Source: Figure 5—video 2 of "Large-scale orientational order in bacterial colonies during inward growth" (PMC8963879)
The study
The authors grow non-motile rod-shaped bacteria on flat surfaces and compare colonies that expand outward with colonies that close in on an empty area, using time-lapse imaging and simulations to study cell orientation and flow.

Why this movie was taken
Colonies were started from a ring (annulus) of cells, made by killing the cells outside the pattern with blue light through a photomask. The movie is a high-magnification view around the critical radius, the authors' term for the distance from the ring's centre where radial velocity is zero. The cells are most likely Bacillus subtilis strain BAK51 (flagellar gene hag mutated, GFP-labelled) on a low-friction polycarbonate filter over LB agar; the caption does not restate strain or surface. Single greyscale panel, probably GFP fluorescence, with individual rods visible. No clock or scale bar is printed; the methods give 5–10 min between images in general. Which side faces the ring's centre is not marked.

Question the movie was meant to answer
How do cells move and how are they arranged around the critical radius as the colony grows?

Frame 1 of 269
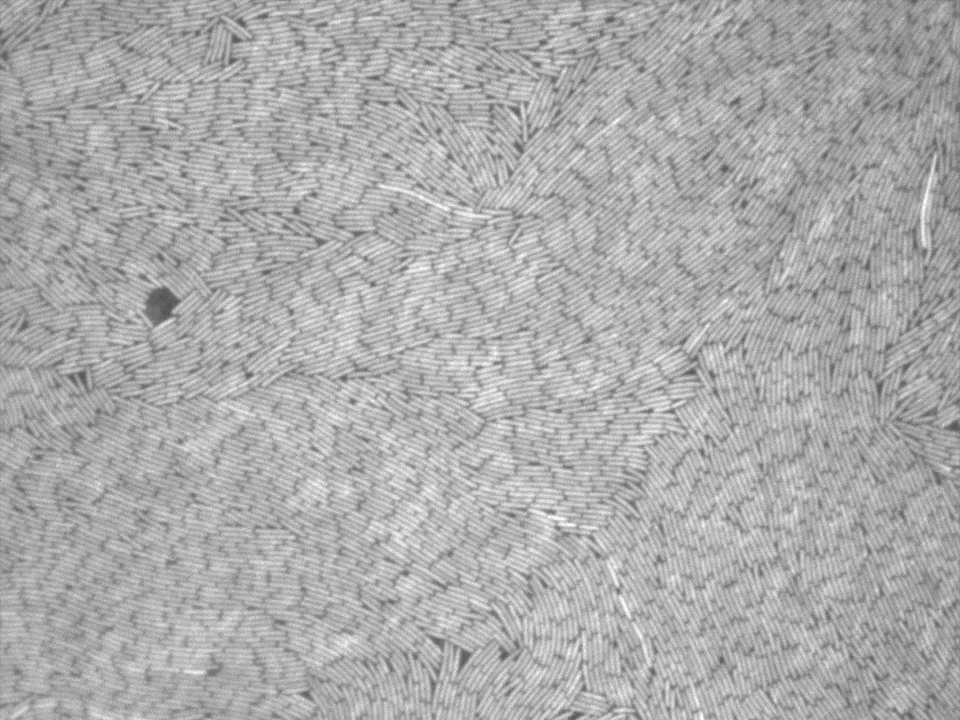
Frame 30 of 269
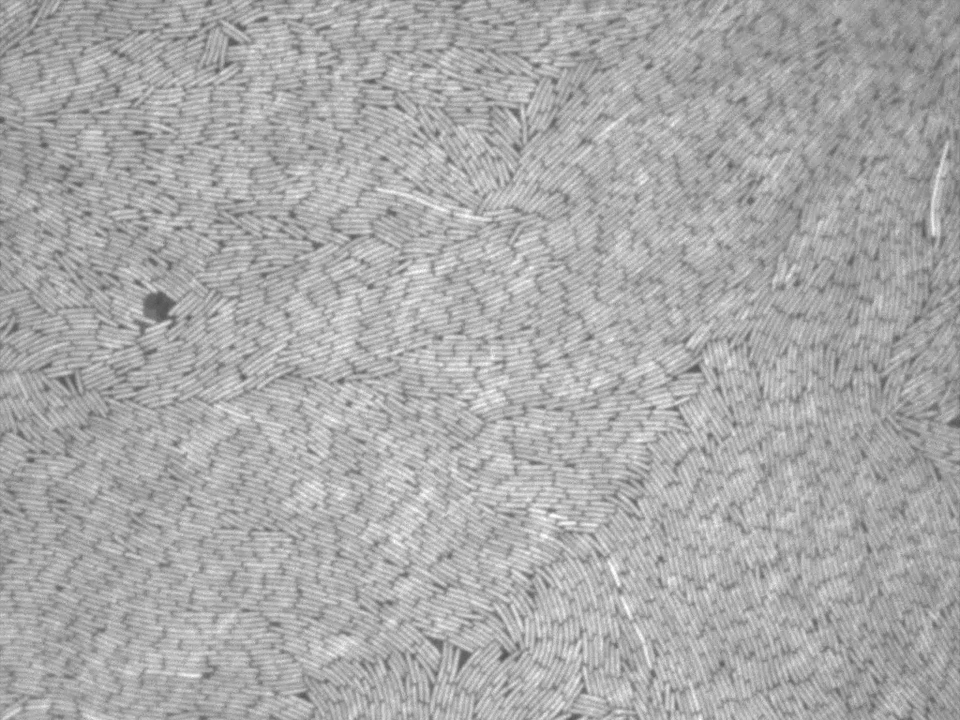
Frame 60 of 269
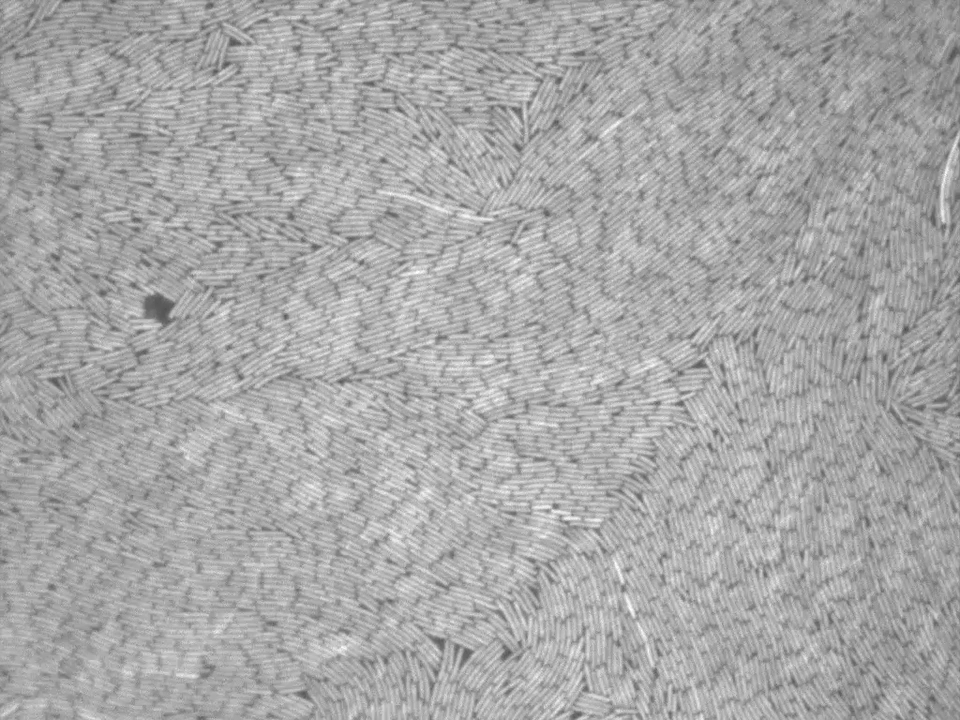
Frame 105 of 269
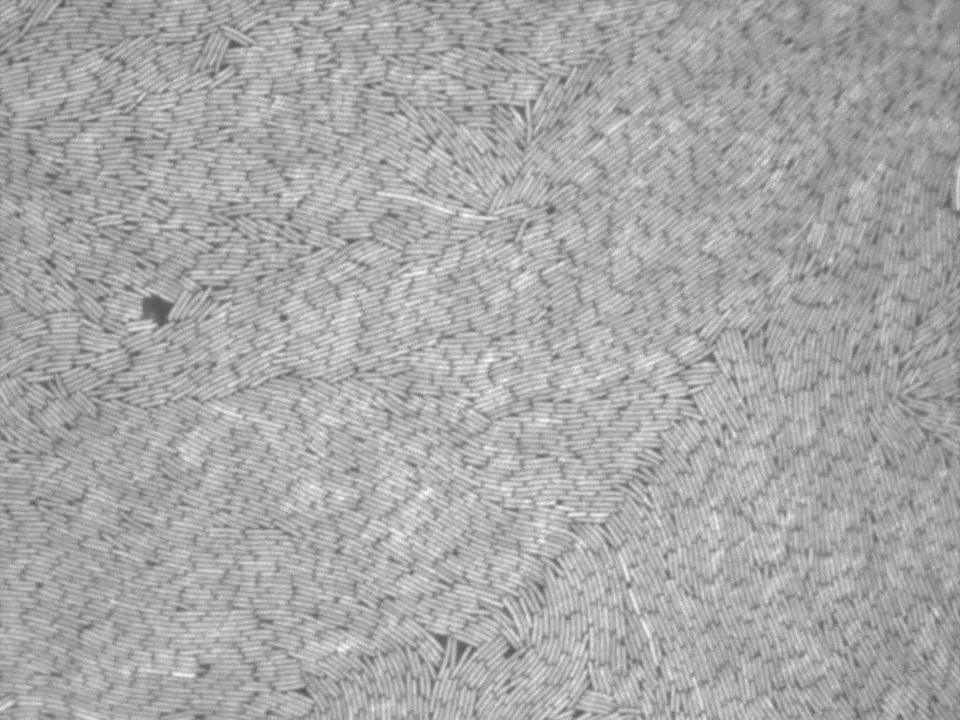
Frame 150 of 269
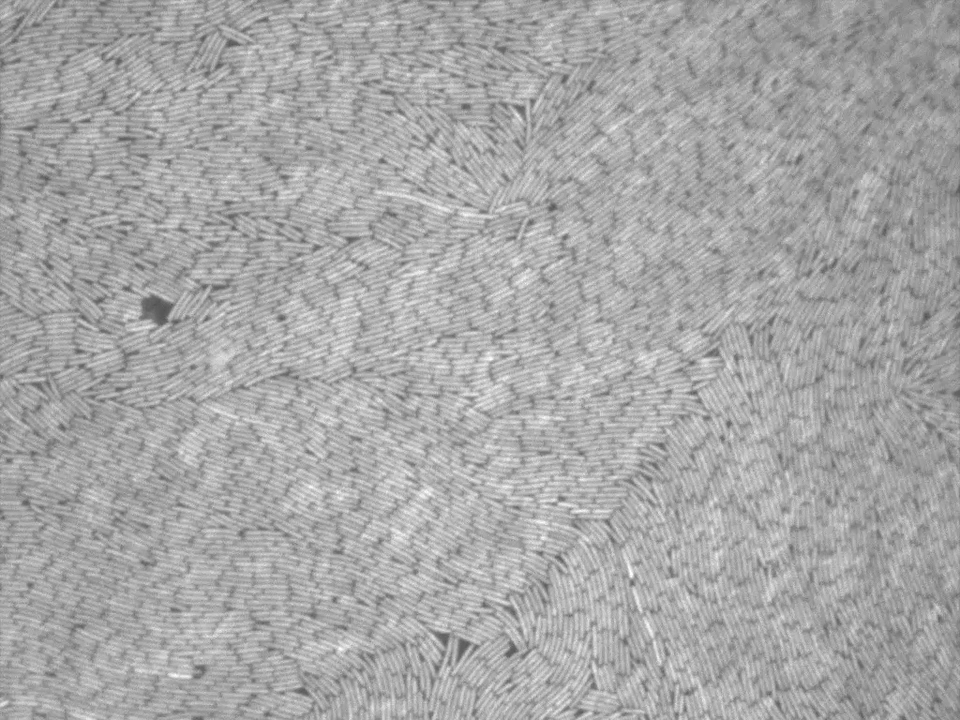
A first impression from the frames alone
Rods leave the plane close to an open gap instead of filling it. The gap loses about a quarter of its area early, stops shrinking by about frame 135, then widens slightly while rods a few cell lengths away are forced upward. A fluid monolayer under pressure should close the hole before paying the cost of lifting. This hints that the packed rods bear load like a solid: they may arch around the hole and transmit stress mainly along their axes. The alternative is that a dead, non-fluorescent cell or a filter flaw fills the gap. The coexistence is seen; both explanations are guesses.

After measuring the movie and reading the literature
Crowded bacteria pile up beside an unfilled hole
In one movie of a crowded single layer of growing bacteria, one hole about three to four cells in area stayed open and moved little while nearby cells flowed past, and about three cell lengths away cells began to pile into a second layer; whether the hole caused this is untested.

The tests that would settle this finding cannot be run here: nothing shows what is inside the gap, no marker fixes the substrate, and no data give stress. What follows rests on one gap and one patch in one movie.

The first reader's description holds. The file is about 18 images, each shown about 15 times. The gap shrinks from 832 to 612 px2 by frame 135, then widens to 660-675 px2. A blurred bright patch appears about 80 px away, three cell lengths, around frames 150-165, and grows past 2,000 bright pixels. Rods elsewhere remain sharp, so this is local overlap or tilting.

What stills could not show is the flow. Surrounding tissue predicts that the gap should move about 30 px left; it ends within 1 px of its starting x. The mismatch exceeds all 204 comparison points, and is already beyond their 95th percentile in frames 1-60 and 60-165. The rim is slow too. The strongest local convergence in frames 60-165 lies where cells lift, but that interval overlaps the first haze, and the area was not convergent in frames 1-60. Convergence therefore accompanies lifting; precedence is unproven. After frame 165 the gap drifts toward +x, so it is not rigidly fixed.

Obstruction by a slow island is one reading. Against it, three other gaps at a domain boundary also stay open, with no patch beside any of them: only one of four persistent gaps is near lifting. One of those three tracks jumps at frame 90. Their persistence does show that unfilled gaps are ordinary here, while large holes close in Fig 1-video 1 and Video 1. Arching is untested. The changing outline argues against one rigid filler of the gap, but a dead cell or filter flaw as a smaller anchor is not excluded.

Fig 5-video 1 shows gaps persisting beside spreading second layers. A spatial link is significant at two of five detection settings and absent at three, so I do not count it as a repeat.

The source attributes second layers near the critical radius to stress and friction and cites this movie; simulations agree. Its Fig 5-supp 7 shows this gap without comment. Several figures and the reporting form remain unopened. Influx-fed layers and defect-linked holes are known in motile Myxococcus. The lifting is ordinary; the flow-lagging gap beside a convergent lifting site is a single case. Brightfield imaging and ablation of small holes would test it.

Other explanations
(1) Independent events, about 45%: lifting is the expected second layer near the critical radius and the gap is merely nearby. FOR: paper's text and simulations; 3 of 4 gaps without lifting; gap-patch association lost at 3 of 5 settings. AGAINST: the convergence zone adjoins the slow island. (2) Dead cell, debris or filter flaw in the gap: not excluded. FOR: low motion, round start, inscribed radius levelling near 10.8 px. AGAINST a rigid filler of the whole gap: area and outline change, brightness 0.50-0.53 of background, close to ordinary gaps at 0.52-0.57; brightness cannot separate a dead cell from empty space. (3) Arching with stress along rod axes: untested. (4) Artefact, about 5%: rods stay sharp, mean grey level is 165-172, and stage drift cancels in the relative measure. Faint blocks inside the gap are compression.

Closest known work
Nearest is the source, PMC8963879 (opened in passages): the same second layer, explained by compression near the critical radius. PMC11754464 (opened in passages): in Myxococcus, net cell influx precedes second layers at +1/2 defects while -1/2 defects favour holes; same pairing of holes and influx-fed layers, but cells are motile and not growing. PMC4208374 (opened in passages): E. coli planar-to-bulk transition through compression and friction; no persistent hole in the passages read. Openings only: PMC6411370, PMC12106844, PMC6180060, PMC9653230, PMC13469578. Five searches were made, so absence is weak evidence. What is left as new: one gap in a growing, non-motile monolayer that lags the flow, with a convergent lifting site about 3 cell lengths away.

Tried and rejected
Gap measurement on a wrong crop, replaced by a check. Coarse tracer ring, smoothed across the gap, replaced by finer PIV. Gap-to-onset association in Fig 5-video 1: uniform null p=0.013, n=18; radius-matched null using preceding-frame gaps, KS p=0.022 (n=19), 0.025 (n=14), 0.170 (n=19), 0.311 (n=19), 0.511 (n=14). Not accepted. Interior texture of the gap rejected as compression blocks.

